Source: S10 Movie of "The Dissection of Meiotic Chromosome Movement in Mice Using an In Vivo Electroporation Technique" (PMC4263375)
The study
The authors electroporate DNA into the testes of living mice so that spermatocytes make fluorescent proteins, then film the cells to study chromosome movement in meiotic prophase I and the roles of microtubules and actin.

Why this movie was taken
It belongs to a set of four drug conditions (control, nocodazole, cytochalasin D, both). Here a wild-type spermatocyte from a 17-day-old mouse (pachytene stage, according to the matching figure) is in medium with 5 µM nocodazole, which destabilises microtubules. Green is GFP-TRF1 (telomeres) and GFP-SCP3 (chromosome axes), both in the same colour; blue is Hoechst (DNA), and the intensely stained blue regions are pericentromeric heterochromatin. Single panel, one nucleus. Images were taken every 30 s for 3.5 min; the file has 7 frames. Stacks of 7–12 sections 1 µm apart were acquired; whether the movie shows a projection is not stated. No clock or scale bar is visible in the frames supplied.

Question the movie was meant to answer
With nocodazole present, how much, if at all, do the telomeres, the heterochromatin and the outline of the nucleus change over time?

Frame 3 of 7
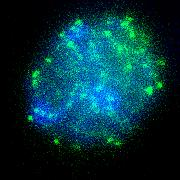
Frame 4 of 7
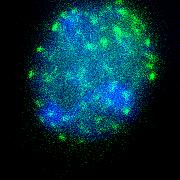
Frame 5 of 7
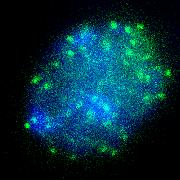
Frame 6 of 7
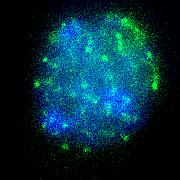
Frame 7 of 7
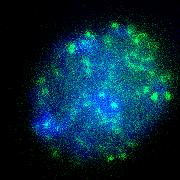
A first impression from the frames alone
Nuclear shape swings back and forth, possibly a contractile oscillation induced by nocodazole rather than left over after it. Seen: from frame 3 on, the nucleus alternates between a leaning form (3, 5, 7) and a more upright form (4, 6), and chromatin and telomeres return to nearly the same arrangement each time. Established: in other cell types, microtubule loss releases the RhoA activator GEF-H1, raises actomyosin contractility and can set off cortical oscillations. Inference: the drug may have started rhythmic squeezing of this thin-rimmed cell, with the nucleus deforming elastically and carrying its telomeres. That differs from the simple view that nocodazole only removes motion. The near-frozen two-drug nucleus fits an actin requirement. Weaknesses: one nucleus, 30 s sampling cannot give a period, and the study's other nocodazole movie does not alternate.

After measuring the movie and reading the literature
Nuclear rocking under nocodazole: seen, already reported
In one sperm-precursor cell with its microtubules dissolved, the nucleus swings between a leaning and an upright position for five images, but the paper already reports and plots this wobble, and nothing here shows that the drug started it.

In pachytene mouse spermatocytes microtubules drag telomeres and turn the nucleus; the paper proposes that actin changes the nuclear outline. Is the swing of this nocodazole-treated nucleus a new, drug-induced contractile rhythm? The tests that would decide this (a myosin inhibitor, one cell before and after drug, fast 3-D imaging) cannot be run on these movies.

The swing is there, in 1 of 6 nuclei viewed and 1 of 2 with nocodazole alone. The Hoechst long axis goes 60, 61, 42, 72, 43, 75, 40 degrees. Leaning frames 3, 5, 7 overlap at 0.94, as do upright frames 4 and 6; across sets overlap is 0.86-0.89. Interior texture also returns (0.88-0.90 within, 0.61-0.81 between).

Several measurements narrow this. The sets differ by 11-15 degrees of rotation, and after rotational alignment the outline difference is nearly the same at lag 1 and lag 2 (0.076, 0.064). So the outline swing is largely rotation, although the upper-to-central heterochromatin distance still alternates (72, 87, 72, 85, 65 px), from deformation or tilt. Frames 1-2 are intermediate and resemble both sets, so two states are not established. Fig 6A, matched by eye, continues with two leaning images in a row. P is 0.035, post hoc; no other movie alternates, although S2 revisits arrangements irregularly.

Induction by the drug is not supported. The paper says shape oscillates 'even in the presence of nocodazole', and Fig 6C, five cells per condition, shows no increase over DMSO. That measure has no described alignment, so I centred outlines: nocodazole 0.113 and 0.061; untreated 0.072 and 0.114 (contaminated by a neighbour); cytochalasin D 0.096; both drugs 0.027. Nocodazole straddles untreated. The two-drug nucleus fits an actin role; the cytochalasin-only nucleus does not, but one nucleus cannot overturn five cells.

Known work cuts both ways: nocodazole provokes RhoA-dependent contractions in suspended cells (PMC2705188), but leaves force fluctuations of suspended fibroblasts unchanged (PMC4275901).

My reading (about 60%): an irregular wobble that does not need the drug, with chromatin returning passively; its actin dependence is the paper's claim and passive return is inference. Rocking on the attachment is the main rival (22%), drug induction less likely (12%). The observation is in the source paper. What is left as new is an undescribed alternation in one nucleus over five frames.

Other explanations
1. Whole cell or nucleus rocking in 3-D on its attachment: about 22%. For: rotation of 11-15 degrees; rigid alignment removes most of the outline alternation (0.076 against 0.064); triangle area of landmarks changes about 20% while projected outline area changes about 10%; centroid moves with the state (y 80, 69, 87, 79, 92). Against: S12 is displaced between frames (raw XOR up to 0.19) with almost no shape change (0.02-0.03), so displacement alone did not deform that nucleus. Needs a z-stack and a fixed landmark; cannot be run.
2. Nocodazole starts or boosts actomyosin cycling (first reader): about 12%. For: nocodazole causes RhoA-dependent contractions in suspended cells (PMC2705188); this nucleus exceeds S9. Against: S2 (0.061) is below both untreated nuclei; Fig 6C shows no increase; suspended 3T3 fibroblasts show no rise in force fluctuations (PMC4275901). Needs one cell before and after drug, and a myosin inhibitor; cannot be run.
3. Focus, stage or threshold artefact: about 3%. For: projection status of the movie not stated, 30 s sampling, GFP threshold break in frame 7. Against: steady sharpness, Hoechst result stable at three thresholds, internal landmarks move.
4. Chance ordering of a wobble: part of the best explanation; P about 0.035, post hoc.
Remainder (about 3%): other causes.

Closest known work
Nearest: PMC4263375 (opened), same nucleus and same wobble; it adds an actin requirement from 5 cells per condition. Left as new: only that this one nucleus returns to two similar positions in alternate frames, visible in Fig 6A but not described in the passages read.
PMC2705188 (opened, passages): nocodazole induces RhoA-dependent contractions in non-adhering cells; same proposed mechanism, different cells, whole-cell contraction. It cites Pletjushkina 2001 and Paluch 2005, not opened.
PMC4275901 (opened, passages): suspended fibroblasts show irregular minute-scale myosin-driven fluctuations; nocodazole leaves force fluctuations unchanged.
PMC6096571 (opened, passages): discusses back-and-forth nuclear rotation in maize meiocytes and 'wiggling' of late spermatocyte nuclei; no nocodazole in the passages returned.
Abstract only: PMC8656277 (yeast meiotic nuclear envelope deformation), PMC10076026 (microtubules oppose actomyosin-induced nuclear invaginations).

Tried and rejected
Fixed 60 s period: against frames 1-2 and later Fig 6A images. Two discrete states: not shown, frames 1-2 intermediate. Pure in-plane rotation: explains most of the outline alternation but not the changing upper-to-central distance. Stretch as the separator: fails (3-5 = 1.10). Focus change: sharpness does not alternate. Raw XOR between conditions: dominated by displacement, replaced by centred and rigid versions. S1 outline: contaminated by a neighbour, used with caution. Reproducing the cytochalasin D effect with aligned outlines: not reproduced in S11 (one nucleus). 'The other nocodazole movie does not alternate': right for strict alternation, but S2 revisits arrangements.

